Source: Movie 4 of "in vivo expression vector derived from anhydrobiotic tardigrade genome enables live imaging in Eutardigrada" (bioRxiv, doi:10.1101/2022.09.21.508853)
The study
The authors build plasmid vectors with tardigrade promoters, deliver them to living tardigrades by microinjection and electroporation, and image fluorescent proteins in the animals. Some tardigrades survive almost complete drying (anhydrobiosis). CAHS proteins are tardigrade-specific unstructured proteins linked to this ability; earlier work on them used test tubes or cells of other organisms.

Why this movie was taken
To follow a CAHS protein in tardigrade cells around drying. Dehydrated tardigrades are filmed while being rehydrated. Left panel (A): CAHS3 fused to the green fluorescent protein mEGFP, expressed from the CAHS3 promoter of Ramazzottius varieornatus. Right panel (B): mEGFP alone, as control. Green reports where each protein is. The animals are probably R. varieornatus, but the caption does not name the species. Playback is 16x real speed; no clock or scale bar is visible in the supplied frames, and the moment of adding water is not stated.

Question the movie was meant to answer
How is CAHS3-mEGFP distributed in tardigrade cells from the dried state through rehydration, and how does it compare with mEGFP alone?

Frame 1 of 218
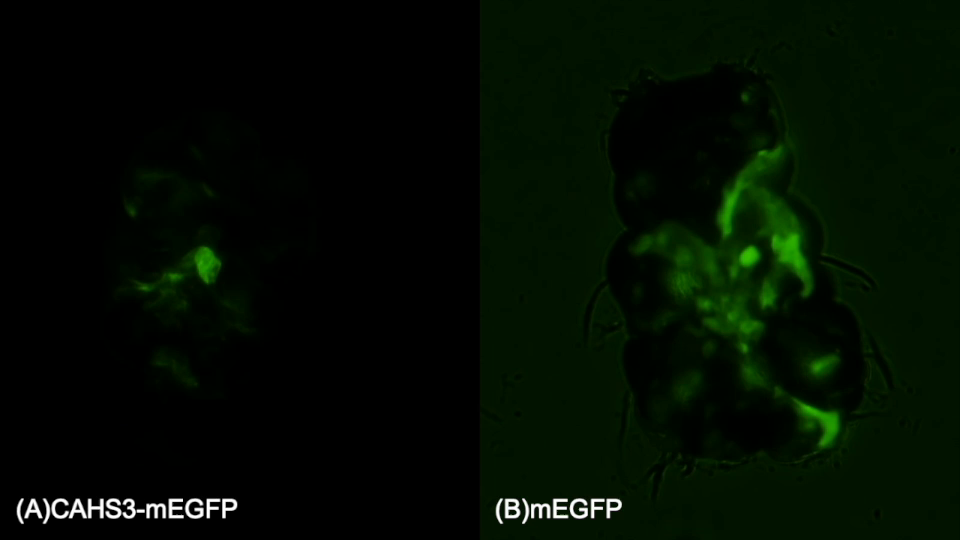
A tardigrade has about a thousand cells: a cuticle-secreting epidermis, muscles, gut, neurons and storage cells that drift in the body-cavity fluid. As water leaves, the animal normally contracts into a compact tun and metabolism nearly stops; water swells and restarts it. CAHS proteins may protect cytoplasm during that loss, and in other work CAHS3 reversibly assembled into filaments in stressed cultured human cells (PMC9592077). Here the CAHS3 promoter drives either the fusion or mEGFP alone, so rehydration tests whether CAHS3 adopts an arrangement that free mEGFP, a small soluble protein, does not.

Both animals are probably still dried. The control's body is short and lobed, with slender claws projecting from its margins. Its mEGFP marks irregular, folded sheets and smaller patches, probably cytoplasm of compressed cells, while much of the body is dark, as expected if plasmid reached only some cells. CAHS3-mEGFP marks one compact, cell-sized body beside streaky patches. This promoter labels mainly epidermis in other experiments (PMC11609603), so both patterns are probably crumpled epidermal cells. The streaks could be CAHS3 assemblies or simply squeezed cell shapes, and since one control patch also carries fine parallel streaks, this frame cannot separate them. The animals' brightness cannot be compared either, because plasmid dose and exposure may differ.

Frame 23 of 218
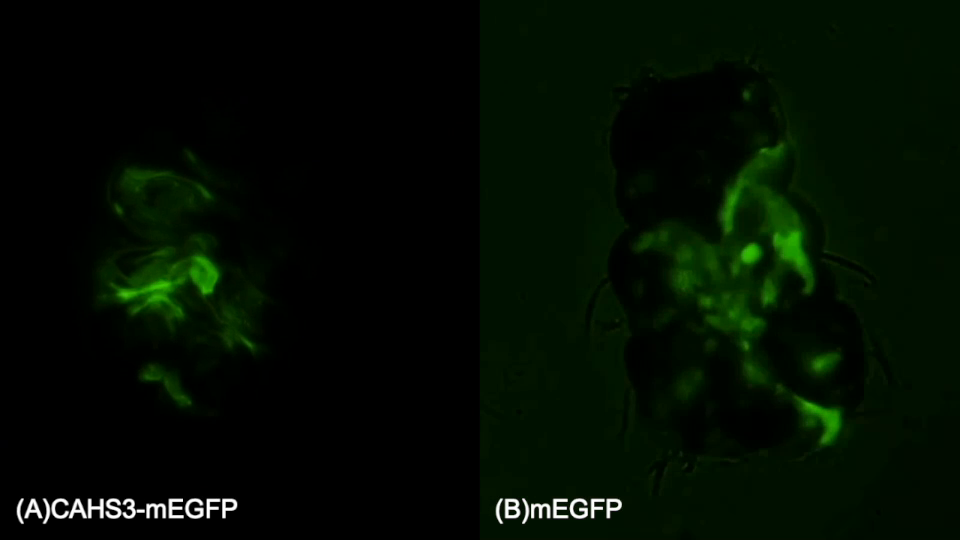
The CAHS3-mEGFP animal has probably just met water. Its signal blurs for about four frames, then returns sharper in the same cells at about twice the total brightness, and keeps climbing more slowly. This is too fast for new protein synthesis. Water more likely reduced light scattering by the dry body or restored fluorescence of dried mEGFP. Refocusing or brighter illumination could have added to the first jump, but would not easily give the slow rise after it.

What emerges over the following frames is CAHS3-mEGFP in long, curved strands and fans, some arching around a darker oval, while the compact cell comes to show a brighter rim and dimmer interior. CAHS3 filaments or bundles could give this pattern, but so could cytoplasm squeezed into thin folds between organs. Most of these strands could not be seen in the dry animal, so water either made them visible or, less likely, let them form. Strands on one flank also spread slightly outward from the compact cell, which may be the first swelling or unfolding.

The control keeps its contracted shape, its claws and the brightness of its mEGFP sheets, so it shows no rehydration yet and the two animals are not at matching stages.

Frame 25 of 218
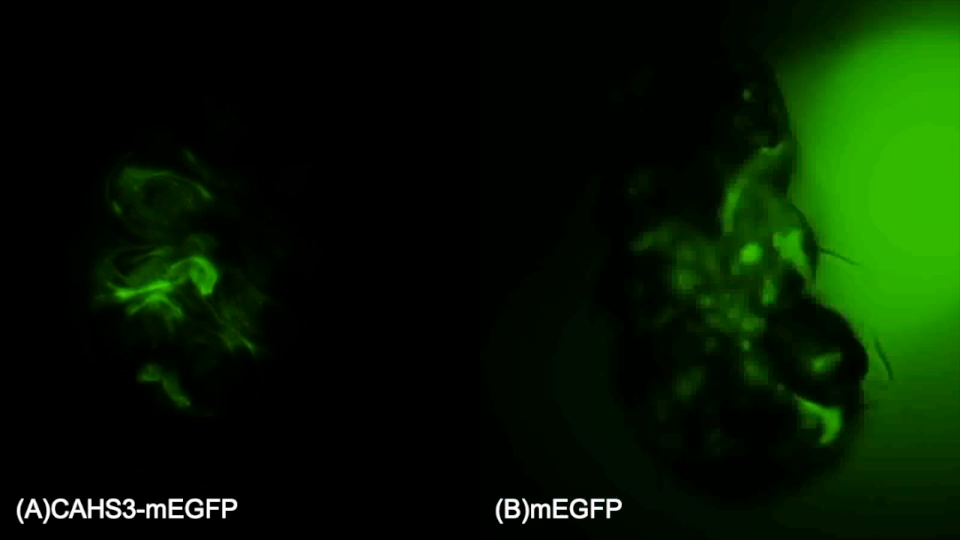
The control animal is probably just being given water, but its cells have not responded yet. A glow first brightens one flank and, a frame later, a much stronger one lies along the opposite flank, outlining the body edge and claws as dark shapes. Something that changes sides this quickly is most likely stray light from an approaching pipette or drop rather than mEGFP leaking from damaged cells. It is far larger than any labelled cell, and the mEGFP sheets, the round spot and the smaller patches keep their places and show no obvious loss of signal. The body stays contracted and lobed, as expected if water must still cross the cuticle and enter the cells before they swell.

In the other animal, the CAHS3-mEGFP strands keep nearly the same paths, with at most slight loosening around the compact cell and along the flank, and their signal still brightens slowly. If that animal is already wet, the strands have not dissolved at once, but so short an interval cannot tell stable assemblies from cytoplasm still folded.

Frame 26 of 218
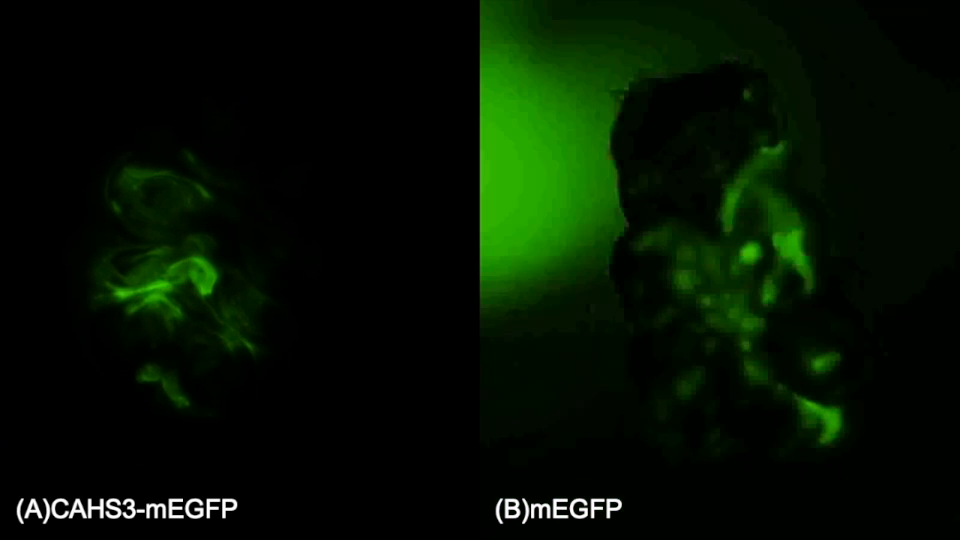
The control animal's cells still have not responded: the mEGFP sheets, the round spot and the smaller patches keep their positions, outlines and approximate brightness. The broad glow has jumped to the animal's opposite side in a single frame, leaving the first side dark. mEGFP leaking from damaged cells would spread from a source and thin out gradually, so this strengthens the stray-light reading, probably from a pipette or a moving water surface. The newly backlit flank shows an indented body edge, consistent with a cuticle still folded over a contracted body. If water has arrived, it has not yet visibly swollen the cells or unfolded the body wall.

The CAHS3-mEGFP strands, the arc around the darker oval and the rimmed compact cell are also unchanged. So brief an interval adds no test of whether the strands are CAHS3 assemblies or folded cytoplasm; that needs the body to swell.

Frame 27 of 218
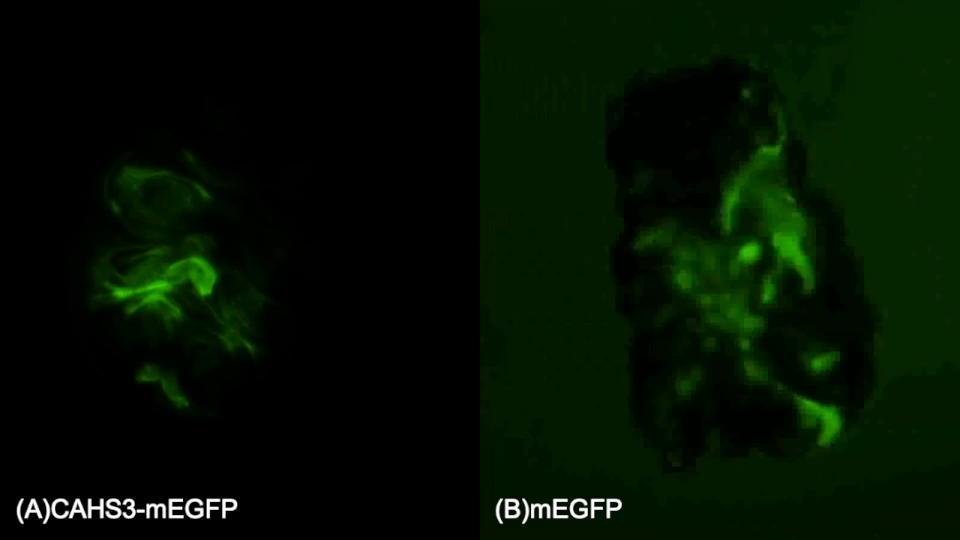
The control animal has probably now been surrounded by water, but its cells have not visibly swollen. The one-sided glow gives way within a single frame to dim, nearly even light on all sides. The dry animal had a similar, slightly weaker background from the start, so this is background light rather than escaped mEGFP, and the labelled cells show no loss of signal. The claws, plain along the dry margins, can no longer be made out, as expected when water replaces air and nearly matches their refractive index, although defocus could hide them too.

The whole contracted body stands out dark, still short and lobed. The round mEGFP spot and patches keep their places, so osmotic swelling and unfolding of the body wall have yet to show. The large mEGFP sheet looks slightly fuller, and a thin extension along the flank is clearer. Water reducing scattering at the cuticle could explain this, but so could a small focus change.

The CAHS3-mEGFP strands and compact cell keep their arrangement, so the comparison still awaits swelling.

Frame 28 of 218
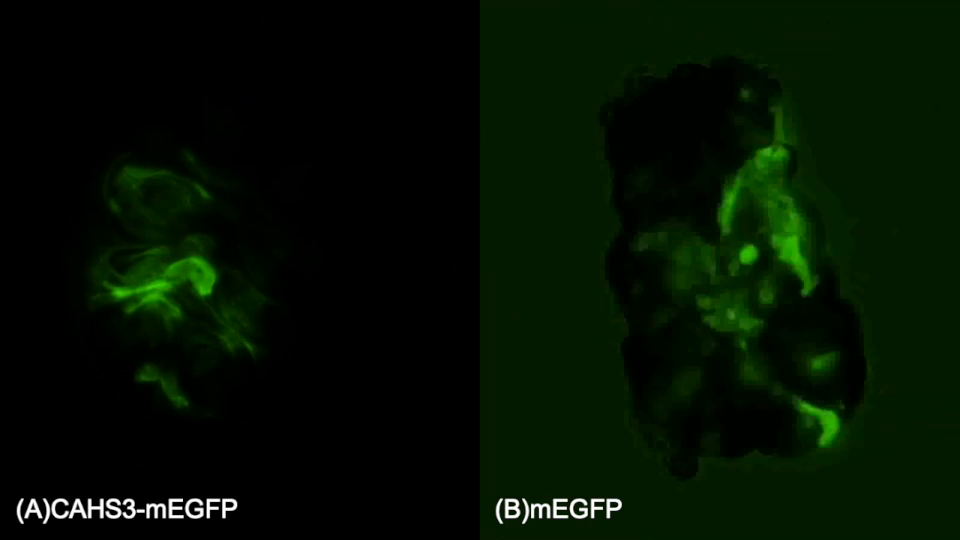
The control animal's tissue has become optically clearer rather than visibly swollen. The large mEGFP sheet, its flank extension and the round spot sharpen in one frame without an obvious change in position, while the body stays short and lobed. Water replacing air around the folded cuticle would reduce scattering and could do this. However, some deeper-looking patches dim or blur as the sheet sharpens, so a focus change probably contributes. Neither requires new mEGFP, and the last one-sided glow evens out rather than building up, which again argues against leakage.

In the clearer view, mEGFP fills the sheet broadly, with brighter margins and a thick tapering end, as expected for soluble protein in folded or flattened cytoplasm. It shows no fans of fine strands like those of CAHS3-mEGFP, which remain unchanged. That difference is only weak support for CAHS3 assemblies: the labelled cells may differ in position and folding, the control's image is coarser, and in other work mEGFP alone looked mesh-like in a drying epidermal cell, attributed to vesicles and compaction (PMC10691207).

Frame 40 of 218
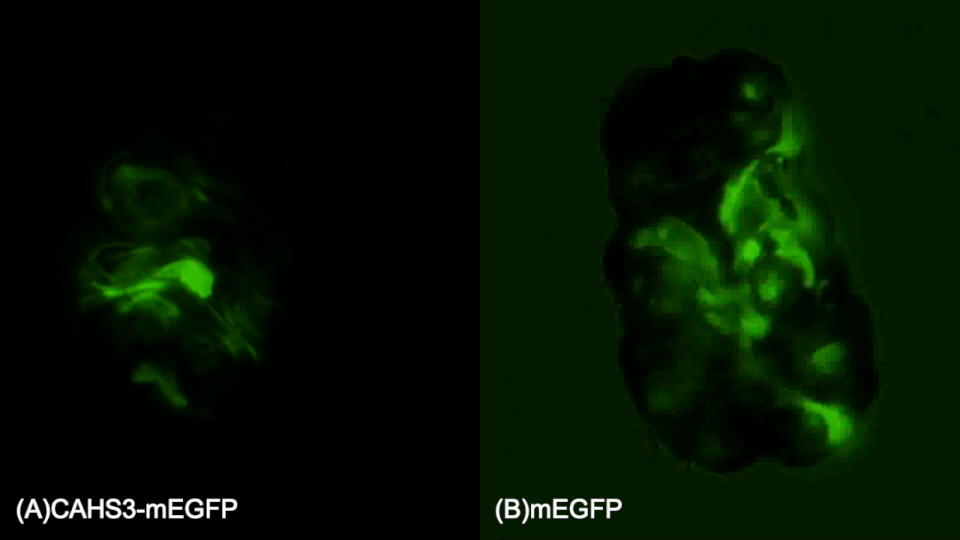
The control animal is now taking up water, and its mEGFP brightens as it does so. Within about five frames the labelled tissue becomes roughly 40% brighter, then holds steady. The image blurs and then sharpens over the same frames, so focus contributes, but the CAHS3-mEGFP animal also brightened early. A rise common to both points to clearer tissue or recovering mEGFP fluorescence, not to CAHS3. The body becomes about 4% longer and its outline smoother, with shallower indentations, as expected if osmotic swelling starts to unfold the cuticle. A wing-shaped patch, several rounded bodies and dark gaps in the large sheet emerge. mEGFP still fills these shapes broadly, and the gaps could be unlabelled organs or spaces between cells.

In the other animal, the fan of CAHS3-mEGFP strands moves slightly outward from the compact cell, and the upper arc opens into a rounder ring. The signal keeps rising until the compact cell reaches the display's upper limit, so the loss of its dim interior may be saturation rather than a filled cell. The strands persist through this loosening, but swelling is still too slight to separate stable CAHS3 assemblies from folded cytoplasm.

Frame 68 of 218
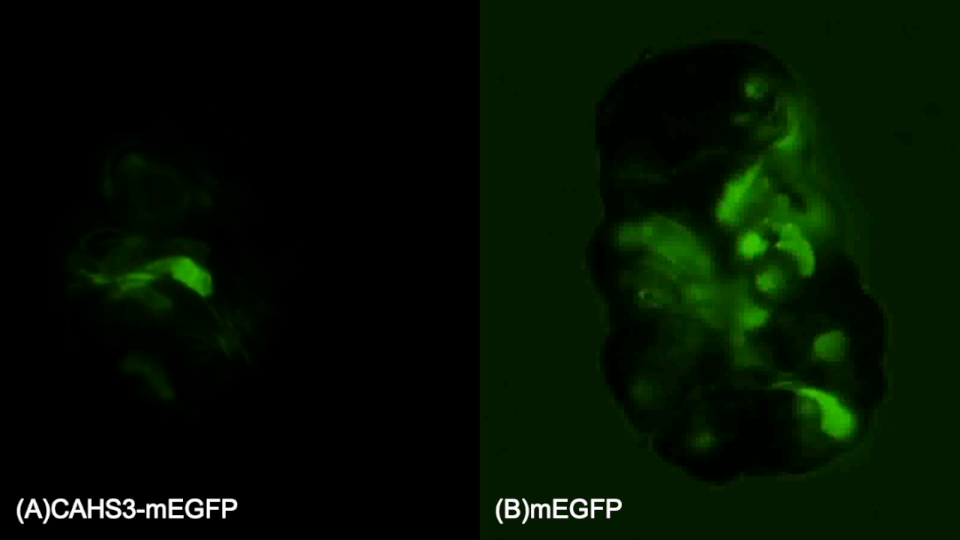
Water is now swelling the control animal. Its body gradually becomes about 10% wider and 5% longer, with rounder bulges along the flanks, as expected when osmotic uptake stretches the folded cuticle. The labelled tissue opens with it: the large mEGFP sheet separates into a band and a hooked piece, and nearby rounded bodies stand farther apart. Focus drifts, but it would not enlarge the body outline this steadily. mEGFP still fills each shape broadly.

The CAHS3-mEGFP signal drops to about half in a single frame early on, in every labelled structure at once and with the strands still in register, then holds steady. Dissolving assemblies should instead replace strands with diffuse signal over many frames, so a cut in exposure or illumination is almost certainly the cause. The fans and ring look fainter for this reason rather than because protein left them. With the display no longer saturated, the compact cell is seen to be broadly filled, and it slowly enlarges. The ring moves slightly away from it, which suggests modest expansion. Stable CAHS3 assemblies remain plausible, but folded cytoplasm is not excluded.

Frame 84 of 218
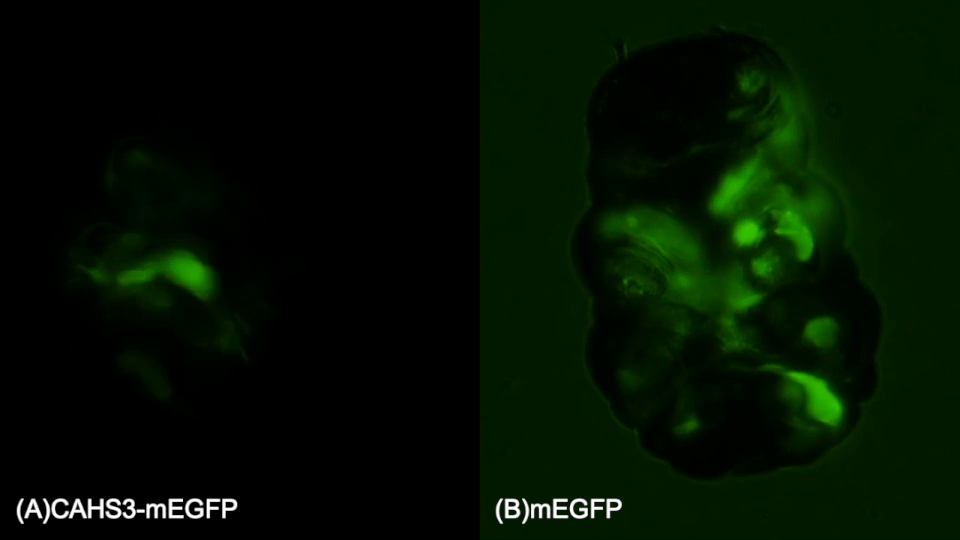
The control animal keeps swelling, but only slightly: its body widens a little and its flank bulges round out, while the mEGFP-filled cells mostly shift together and keep their spacing. Slender claws reappear at one end, and fine nested arcs sharpen around a granular spot on one flank. The arcs are probably cuticle folds around a leg still drawn into the body, so uptake seems to precede full limb extension. Refocusing contributes, since the hooked mEGFP piece broadens and then narrows again. One rounded body now looks mottled, possibly a storage cell whose reserve granules exclude soluble mEGFP, so unevenness alone does not indicate assembly.

The CAHS3-mEGFP strands keep their paths for most of the interval, then blur together with the compact cell near the end. Their overall layout and faint outlying fans remain, so this is more likely defocus or slight movement than dissolving assemblies. Neither animal shows clear active movement, so the strands' fate after recovery is still untested.

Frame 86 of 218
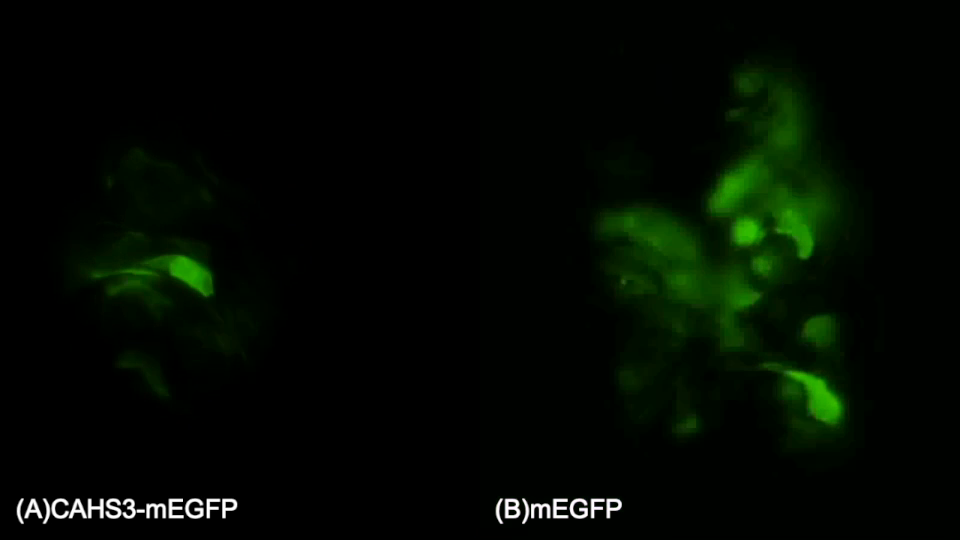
The CAHS3-mEGFP strands have survived the earlier blurring: within two frames they separate again along nearly the same paths beside the compact cell, showing defocus or slight movement rather than disassembly. The compact cell now looks fairly evenly filled and sharply angular, with strands tapering away from it. These may be CAHS3 bundles, but thin cytoplasmic extensions or folded cells edge-on could look the same.

The control's cells do not visibly move or swell. The light around the body disappears almost at once, taking the outline and claws with it, while the mEGFP sheets, rounded bodies and hooked piece stay in place and keep most of their signal. It was therefore background or transmitted light switched off, not escaped mEGFP, and from here body swelling can be judged only from the labelled cells. The nested arcs and the mottling of one rounded body also largely fade, but the whole labelled tissue blurs in the same frames, so this does not show whether they emit light themselves. What remains is mostly broad, smooth mEGFP signal, consistent with soluble protein, though blur and compression limit fine detail.

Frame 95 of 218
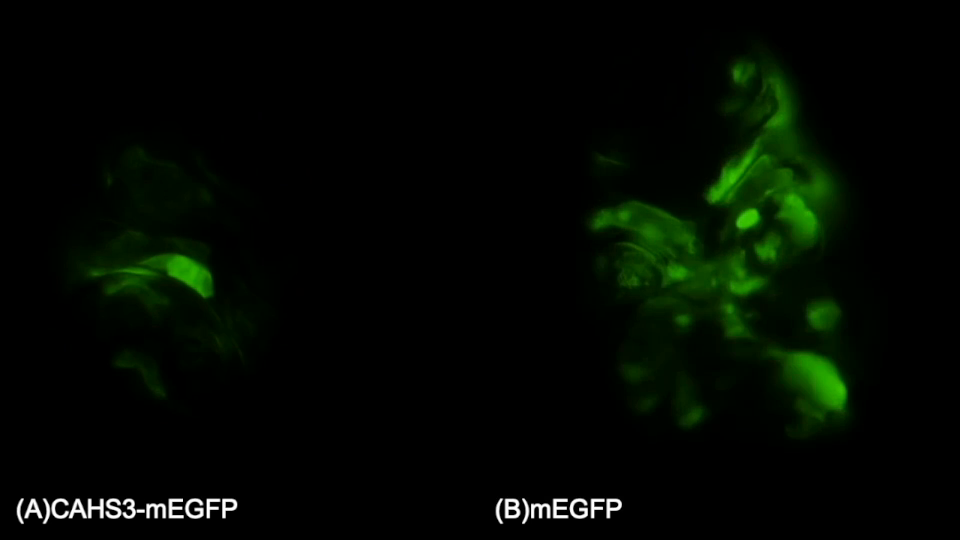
The control's cells are being seen at a different depth rather than rearranging. Within about two frames, the mEGFP sheets, the rounded bodies and the hooked piece sharpen almost in place, while the large tapering cell blurs and widens, so its apparent enlargement is not swelling. The sharper view shows the sheets to be creased, with thin bright edges and a long dark groove, as expected for soluble mEGFP in cytoplasm still folded in a partly expanded body.

The nested arcs and granular spot return without the background light, so they do emit signal, either mEGFP in thin epidermis around a drawn-in leg or cuticle autofluorescence. Since mEGFP alone can look this streaky, thin strands are weak evidence for CAHS3 assemblies.

The CAHS3-mEGFP strands keep their paths. The compact cell continues to enlarge slowly and looks faintly banded, and distant streaks are slightly clearer, possibly internal CAHS3 structure but more likely a small focus change.

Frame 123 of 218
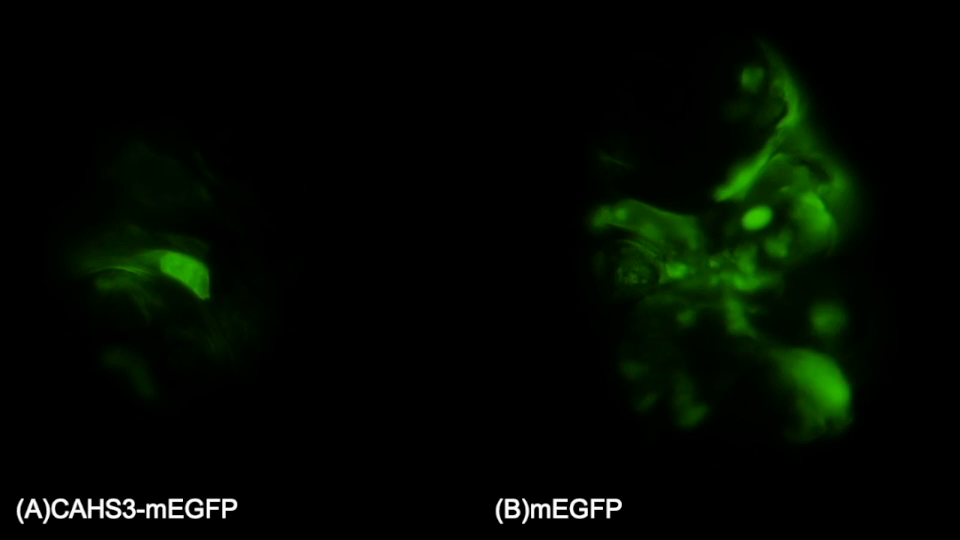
The compact CAHS3-mEGFP cell is swelling: its outline grows by about a fifth while its edge stays sharp, and its faint banding fades. Total CAHS3-mEGFP signal rises slightly, so bleaching does not explain what happens to the strands. They lose contrast midway, within about two frames, together with the more distant streaks, and the ring around the dark oval evens out. A change that sudden points to a different depth coming into focus. A diffuse glow also builds beside the strands, however. Labelled cells lifting out of focus as the body expands could produce it, and so could some CAHS3 dispersing. The main strand keeps its path.

The control animal is still slowly taking up water, and its body is opening unevenly. The labelled tissue on one flank moves gradually outward, while the granular spot and claw opposite hardly shift, so the distance between them grows. A dark gap near the outer flank widens, the groove in the creased sheet narrows and the oval body looks rounder and larger. Swelling and unfolding cytoplasm would explain this, though focus drift probably contributes to the changed shapes. mEGFP still fills these structures broadly. Neither animal shows obvious active movement.

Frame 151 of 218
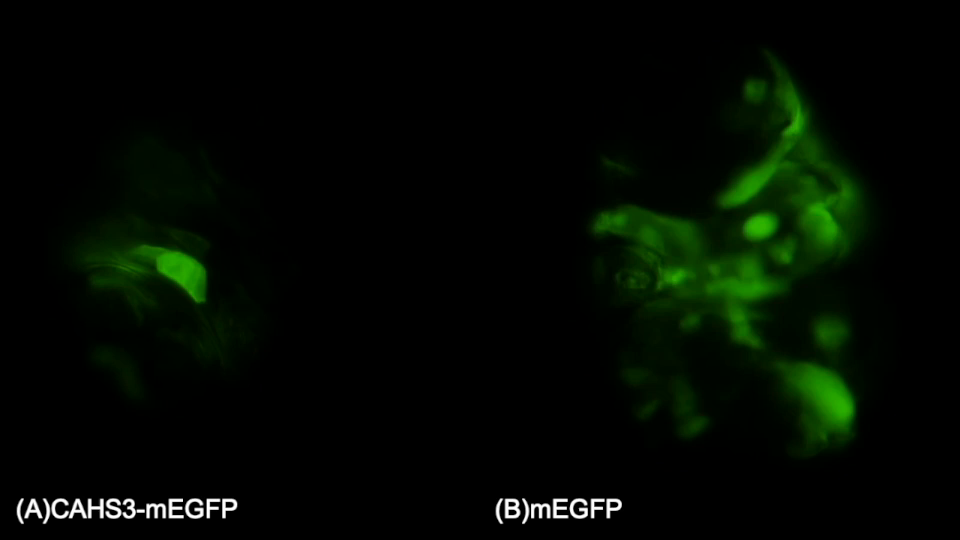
The compact CAHS3-mEGFP cell is still swelling, though more slowly: its outline grows by roughly another eighth, its interior stays broadly filled and its edge is sharp and angular. The strands beside it survive. They blur for a single frame with the whole image, then recover along nearly the same paths, and by the end several fine, nested curved strands are resolved, with faint streaks on the cell's far side. The diffuse glow beside them continues to rise, so the fine strands now stand on a brighter haze, from tissue moving out of focus or from some CAHS3 dispersing. Strands that outlast this much swelling fit stable CAHS3 assemblies, but folds of thin epidermis or cell borders could look the same.

Swelling in the control animal has slowed. Most mEGFP-labelled cells drift together, and only the outer flank moves slightly farther from the granular spot, so whole-body movement exceeds new expansion. The tapering piece near the oval body looks fuller and small central spots blend into a broader band, through slight unfolding or focus drift. mEGFP remains broad within its cells. Neither animal clearly moves its limbs, so active life has not visibly resumed.

